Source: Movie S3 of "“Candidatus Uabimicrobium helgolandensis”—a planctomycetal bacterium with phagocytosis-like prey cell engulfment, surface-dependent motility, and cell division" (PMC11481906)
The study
The authors use light microscopy to study the morphology and behaviour of a planctomycetal bacterium, "Candidatus Uabimicrobium amorphum", which looks amoeba-like under the microscope. To avoid mistaking one for the other, they also film eukaryotic amoebae of comparable size, Hartmannella sp. CCAP 1534/15 and Squamamoeba japonica CCAP 1493/1, and compare them with the bacterium.

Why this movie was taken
It is part of the eukaryotic comparison and shows Hartmannella sp. CCAP 1534/15, an amoeba of about 20 µm, in a culture that also contains prey bacteria. No treatment, stain or fluorescent marker is mentioned. The image looks like transmitted-light phase contrast, but the method is not stated for this movie, so colours should not be read as markers. Single panel, 137 frames. The printed clock runs from 00:00:00 to 00:34:00, read here as h:min:s, so about 15 s per frame. Scale bar 10 µm. The text does not identify the smaller cell types seen around the amoeba.

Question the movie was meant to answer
How does this amoeba move and change shape over time, and, if it divides, what does division look like?

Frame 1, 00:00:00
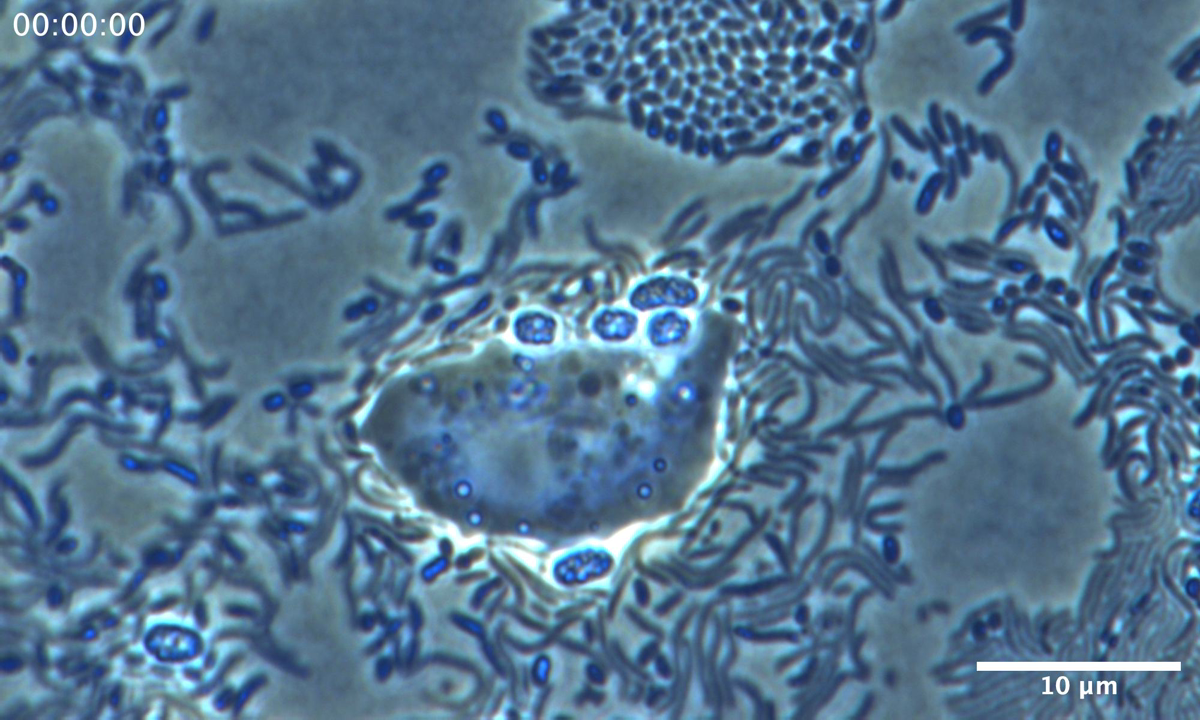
The subject is a single Hartmannella amoeba, a eukaryote about 18 µm long and 10 µm wide here, lying among much smaller prokaryotic cells: a packed colony of short rods, looser chains and curving filaments. Some are presumably its prey. In related amoebae, actin assembles under the membrane while myosin contracts the cortex, driving cytoplasm into a clear, organelle-free front. The same machinery engulfs bacteria into food vacuoles and, after mitosis, pinches the cell in two. The movie asks how this cell moves and reshapes itself, and whether and how it divides, as a reference for the amoeba-like planctomycete.

At the start the amoeba is broad and compact, tapering at one end and drawn into a corner at the opposite side. Its margins there are smooth and grey, probably granule-poor hyaloplasm, while the interior holds small refractile droplets and darker inclusions, some likely food vacuoles. A pale round area nearly 5 µm across with a greyer core about 2 µm wide is probably the nucleus with its single nucleolus. An intact nucleolus points to a cell not yet in advanced mitosis. No cleavage furrow is visible, and one frame cannot show a direction of travel. Five granular ovoid cells, 2–3 µm long and unidentified, sit against its edge; they appear to be outside it, and contact alone does not show feeding.

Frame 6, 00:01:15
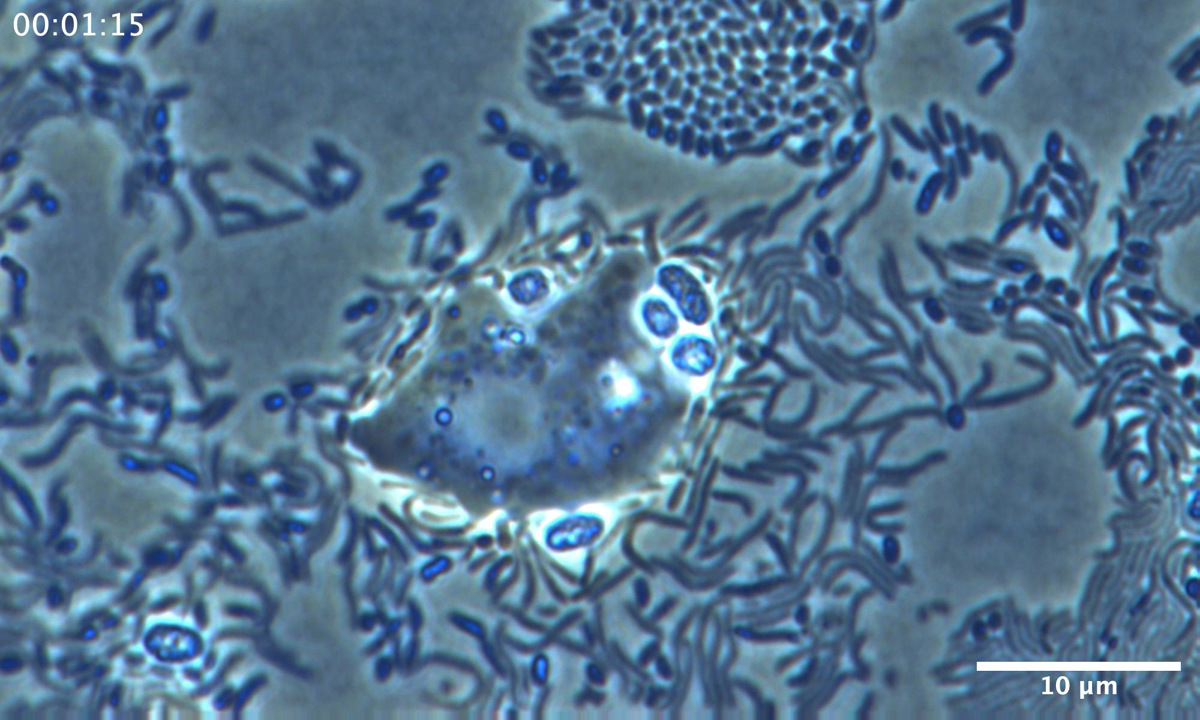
The amoeba is reshaping itself with short-lived lobes rather than travelling along one axis. Its tapered end pushes out a clear lobe by about 30 s and partly draws it back by one minute. By 1:15 a broader lobe has pushed several micrometres out between the lone ovoid cell and the group of three, while the original corner has gone and the opposite margin has pulled in slightly. Local actin growth or cortical weakening, with myosin contraction elsewhere, probably redirects the cytoplasm; the shifting droplets fit such flow.

The three ovoids swing around as the lobe emerges, and the one at the opposite edge follows the retreating margin, while a similar cell away from the amoeba stays put. Contact or adhesion therefore probably moves them; none is clearly engulfed.

The pale nuclear region keeps its greyer core throughout, unchanged in contrast, so it is very likely a nucleus with an intact nucleolus. That argues against advanced mitosis, and no cleavage furrow is visible.

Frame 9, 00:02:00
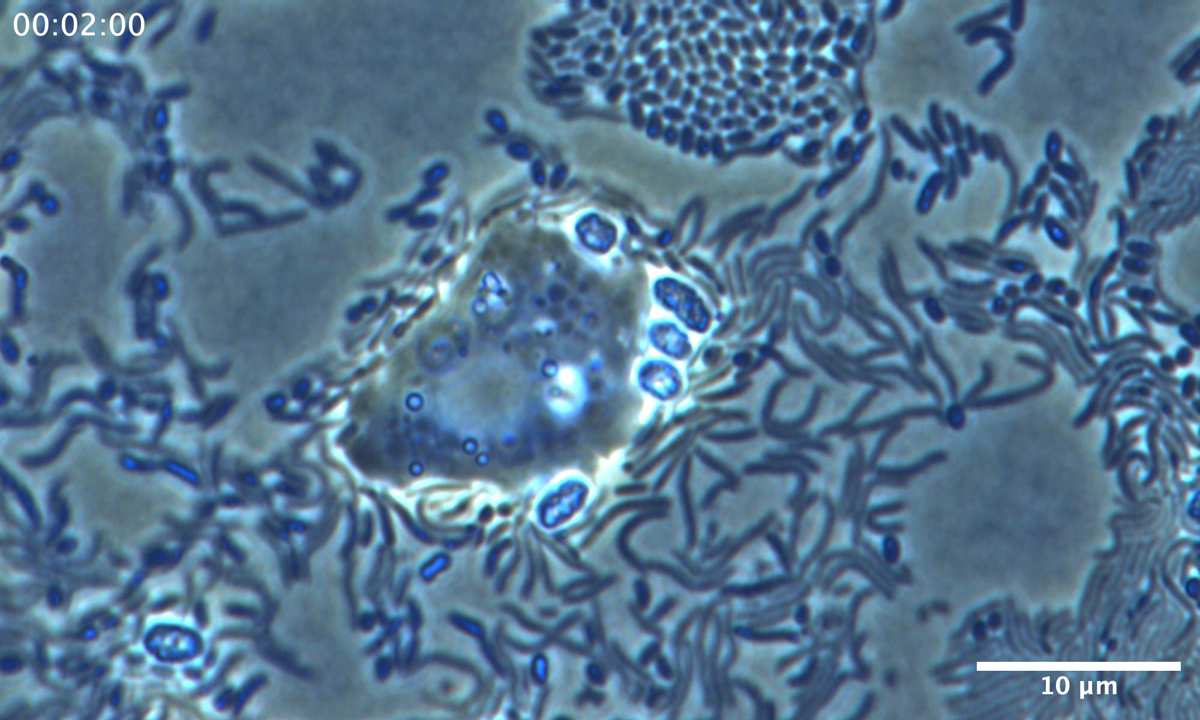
The amoeba swaps one lobe for another. By 1:45 the clear lobe between the lone ovoid cell and the group of three has blunted, and the margin on the lone cell's other side is swelling outward. By 2:00 this new bulge is the leading front, and a cluster of refractile inclusions has shifted into it. Meanwhile the flank beside the three ovoids and the adjoining lower margin draw inward, while the tapered end barely moves, perhaps because it is attached. Cortical contraction at these retreating margins probably drives cytoplasm into the new lobe.

The lone ovoid is first pushed outward, then slides about 2–3 µm along the margin. The lower ovoid and the nearest of the three follow the retracting edges, supporting contact or adhesion; none is engulfed.

The probable nucleus remains single, rounded and grey-cored, with no furrow. The bright vacuole-like body moves closer to it and looks larger; a filling contractile vacuole is possible, but a focus change could explain this too.

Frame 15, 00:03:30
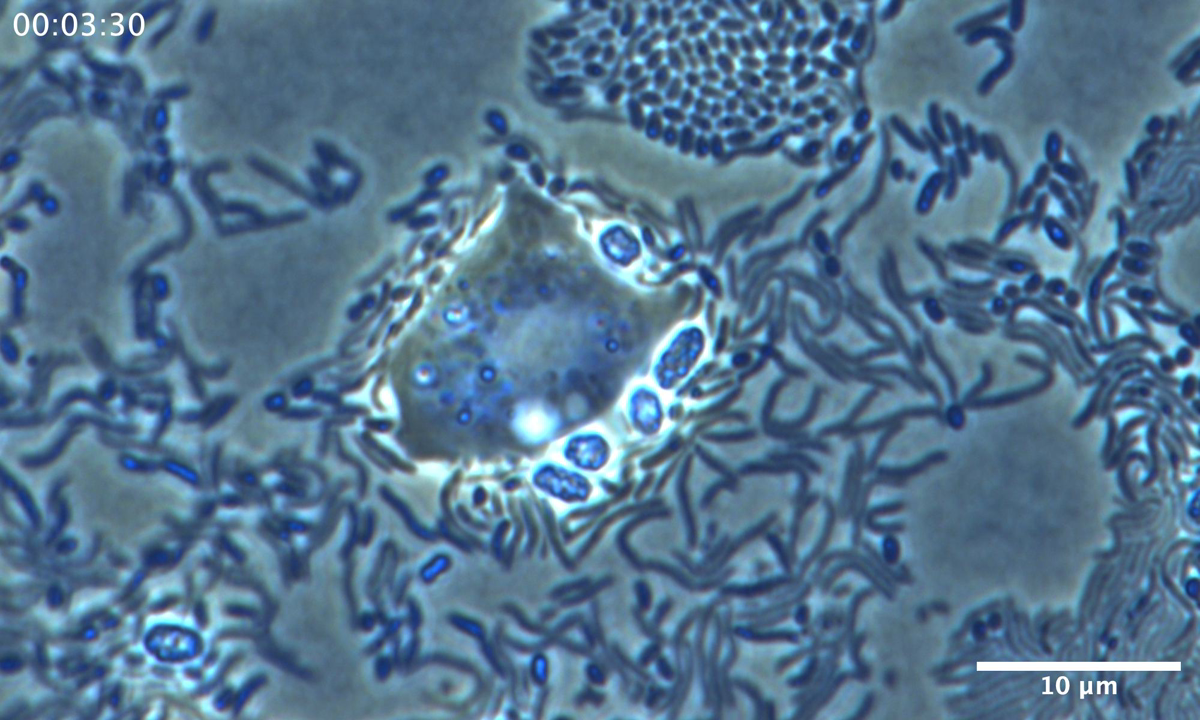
The amoeba's body now shifts toward its new fronts, beyond reshaping in place. The apical bulge first extends into a clear, pointed lobe beside the lone ovoid; by 3:00 a second clear lobe pushes between that ovoid and the group of three, and droplets enter its base. Only then does the opposite tapered end let go, retracting about 2–3 µm by 3:30. Its earlier stillness fits attachment, so weakened adhesion and actomyosin contraction probably now release this trailing end.

The pale nuclear region moves about 4 µm toward the new lobes, probably carried by cytoplasmic flow. It stays single, but its grey core, still distinct at 2:45, weakens at 3:00 and is barely detectable by 3:30. The nucleolus may be breaking down, an early sign of mitosis, or the moving nucleus may have left the focal plane, although droplets beside it stay sharp. No furrow appears. The bright vacuole-like body moves instead to the trailing margin, as contractile vacuoles often do in amoebae, with a fainter one beside it; no discharge is seen.

The three ovoids slide rearward until the foremost meets the lower one, displaced by the lobe or carried by surface adhesion. None is engulfed.

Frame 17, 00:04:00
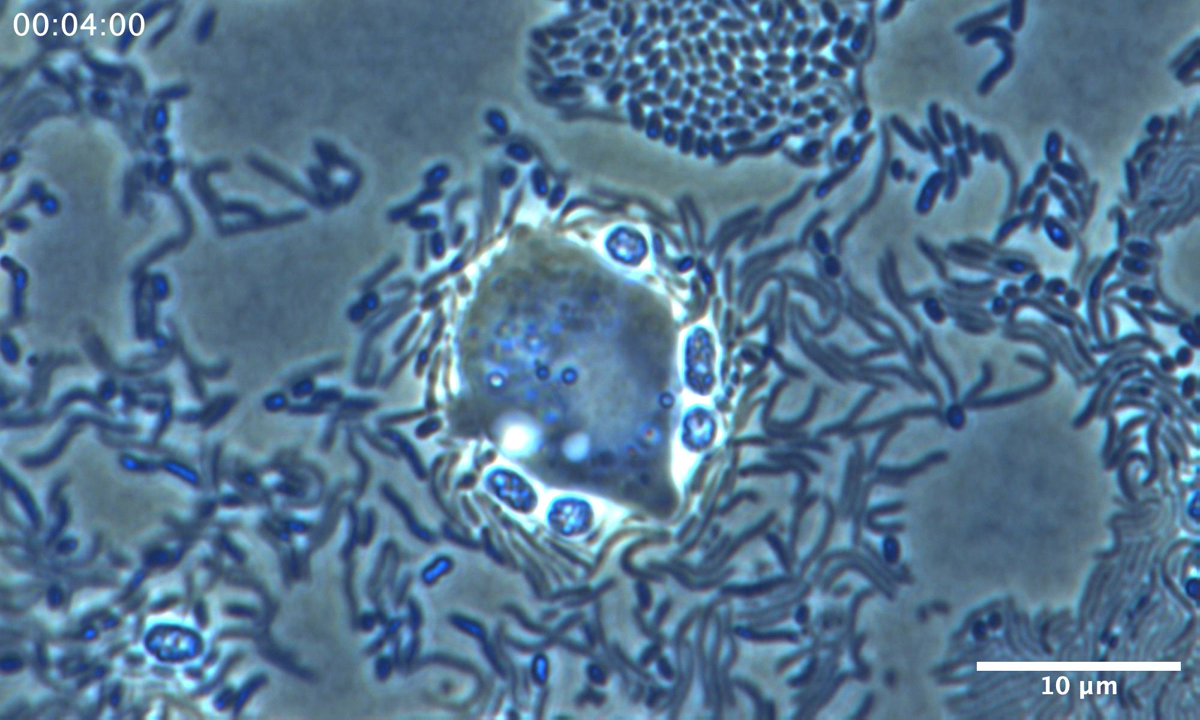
The amoeba abandons its apical front and turns toward a new lobe on the flank that had been drawing inward. By 3:45 a blunt, granule-free lobe has pushed about 5 µm out between the ovoids. It looks darker than the earlier fronts, so it is probably thicker. Such a fast bulge fits cytoplasm being squeezed through a locally weakened cortex, though rapid actin assembly could also produce it.

By 4:00 the lobe's tip has nearly stopped while its base widens and inclusions enter. The apex and the old trailing end have each withdrawn 2–3 µm, mostly in this second half, so retraction probably supplies the cytoplasm.

The pale nuclear region shifts about 4 µm toward the lobe; it remains single, with no furrow. Both vacuole-like bodies persist near the margin without discharging. The fainter one has brightened, through filling or refocusing.

The lobe wedges the ovoids into two pairs, showing that it displaces them. None is engulfed.

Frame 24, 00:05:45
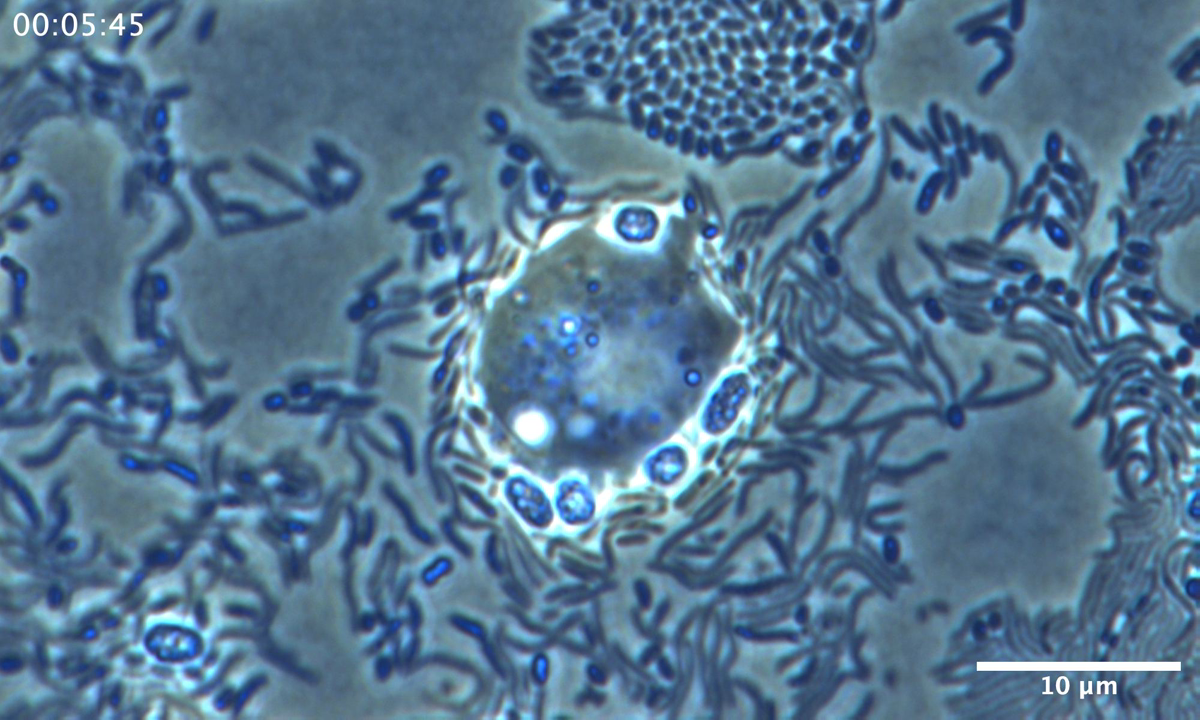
The amoeba gives up the flank lobe and redirects its cytoplasm toward the apex side, again without committing to one front. The lobe sharpens, then collapses by 4:30. By 5:00 its former margin is scalloped into small points, probably retraction fibres or adhesions that held while actomyosin pulled the cortex inward. Meanwhile a dark, granule-free lobe has extended 3–4 µm between the apical ovoid and the flank pair. It broadens rather than advancing, and small projections then rise on each side of the apical ovoid. The cell ends rounder, about 13 µm across, with its body shifted roughly 2 µm.

The projections flank the apical ovoid, but it stays outside in an open notch, so uptake is not shown. The flank pair slides rearward along the margin as the new lobe emerges.

The pale nuclear region becomes rounder and clearer, still single and without a furrow; rounding alone does not indicate mitosis. The bright vacuole-like body has still not discharged, which weakens, but does not exclude, the contractile-vacuole reading.

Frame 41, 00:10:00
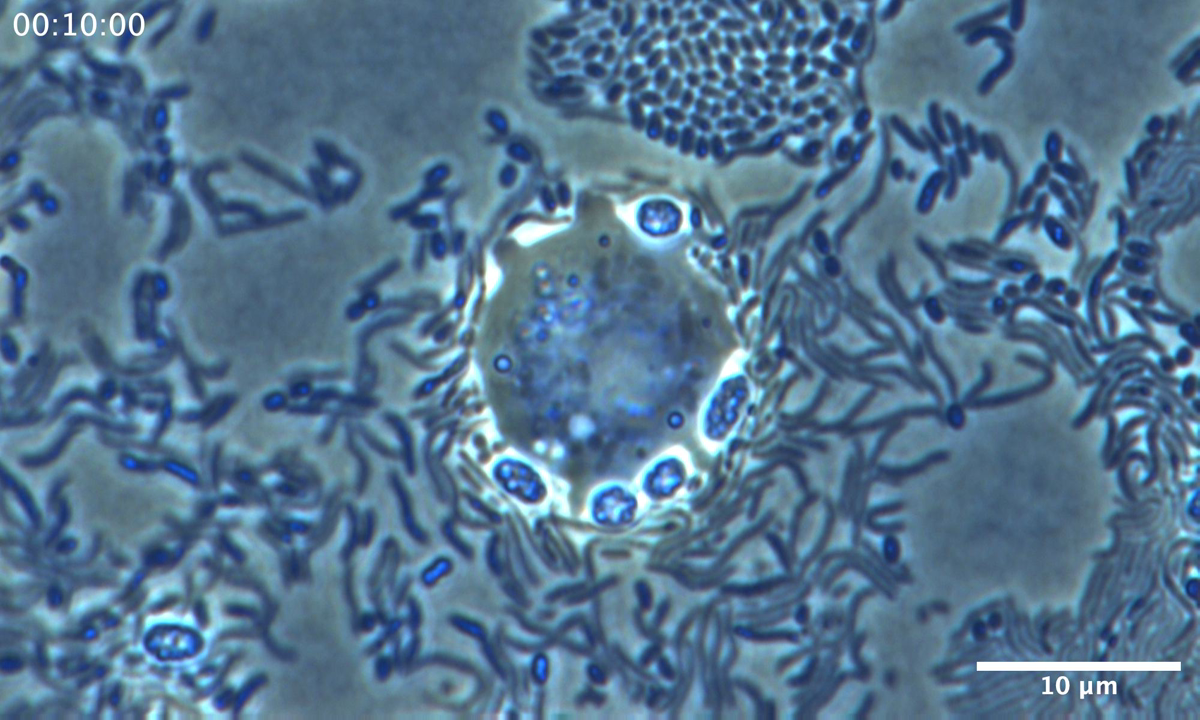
The amoeba has probably just expelled water through a contractile vacuole, while largely pausing its travel. The bright body, nearly 2 µm across, moves outward until it meets the membrane at 7:00–7:15 and is gone by 7:30, within a single 15-s step. By 8:30 two or three tiny vesicles occupy the same region and persist to 10:00. Contact, abrupt loss and new small vesicles fit discharge followed by early refilling, so the earlier lack of discharge was only the filling phase. The expulsion itself is not resolved, and loss of a food vacuole remains possible. The neighbouring fainter body persists, so it did not empty with it.

The cell stays broadly rounded. From 8:00 a narrow clear lobe projects 1–2 µm beside the apical ovoid, while the adjacent margin draws into concave arcs between points, probably cortical tension acting between adhesions. Droplets keep shuffling, so cytoplasmic flow continues without net advance.

The rear ovoids separate early, but all remain outside. The pale nuclear region becomes more diffuse; no furrow appears.

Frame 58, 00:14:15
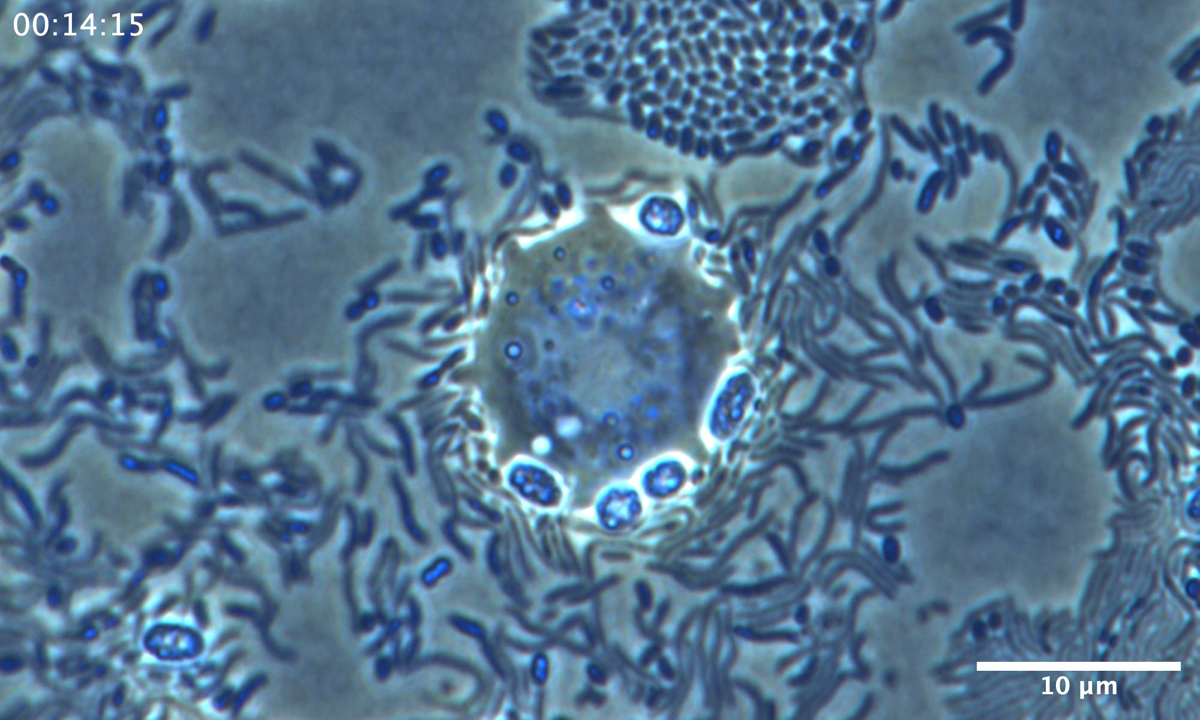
The amoeba is still paused, and its water-regulating system now appears to be refilling. The tiny bright vesicles near the rear ovoid give way to one round vesicle by 11:30, which enlarges from about 0.5 µm to about 0.8 µm by 14:15. That sequence fits small vesicles fusing and then filling, strengthening the contractile-vacuole reading, although the fusion itself is not resolved. The larger neighbouring body persists without discharging, so it is probably a separate compartment.

The cell keeps its position and roughly 13 µm breadth. Its apical projection stays short, while more of the margin becomes concave between points, some of them near bacterial rods; cortical tension pulling against scattered adhesions would explain this. Droplets drift only slowly, about 2–3 µm along the lower cortex in four minutes, so cytoplasm circulates without a directed stream.

The pale nuclear region stays single and central, without a resolvable nucleolus. Rounding and nucleolar loss can precede mitosis in amoebae, but poor focus could hide the nucleolus, and no furrow is present. All the ovoids remain outside.

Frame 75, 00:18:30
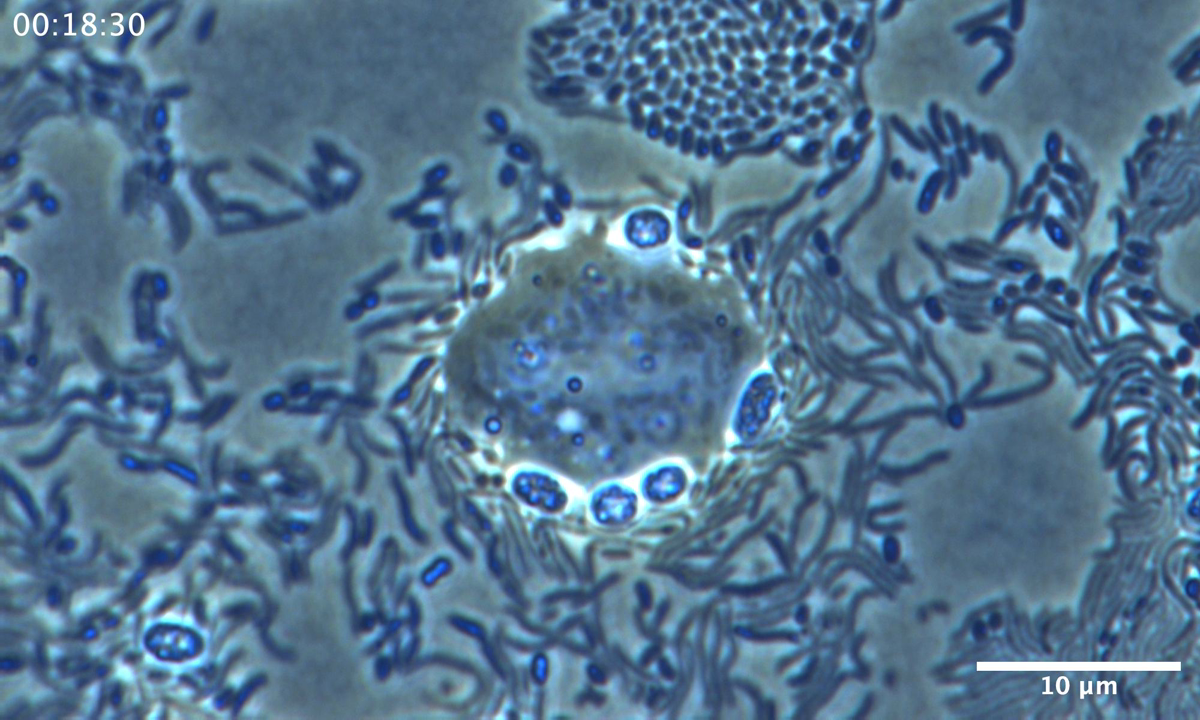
The amoeba now appears to be dividing its nucleus and elongating for cytokinesis. Its pale nuclear region stays roughly round, about 4 µm across, until about 16:00. By 16:30 it is a short barrel edged by granules, which would fit a metaphase spindle; it then stretches to about 5 µm by 17:00 and over 6 µm by 17:15–17:30. This fits anaphase, with a lengthening spindle excluding granules and separating chromosomes, though neither spindle nor chromosomes is resolved. The earlier rounding and missing nucleolus now look more like preparation for mitosis than poor focus.

The cell body follows: between 17:45 and 18:30 it extends along the same axis to about 16 by 12 µm. Both ends bulge smoothly while the apical margin pulls in and the apical ovoid moves with it. Polar cortical relaxation with equatorial contraction probably drives this, but no furrow is visible yet. Migration alone is less likely, because the nuclear region elongates first.

The refilled vesicle reaches nearly 1 µm by 16:00 and vanishes between 16:45 and 17:00, about nine and a half minutes after the first loss, supporting a contractile-vacuole cycle. Its fainter neighbour persists.

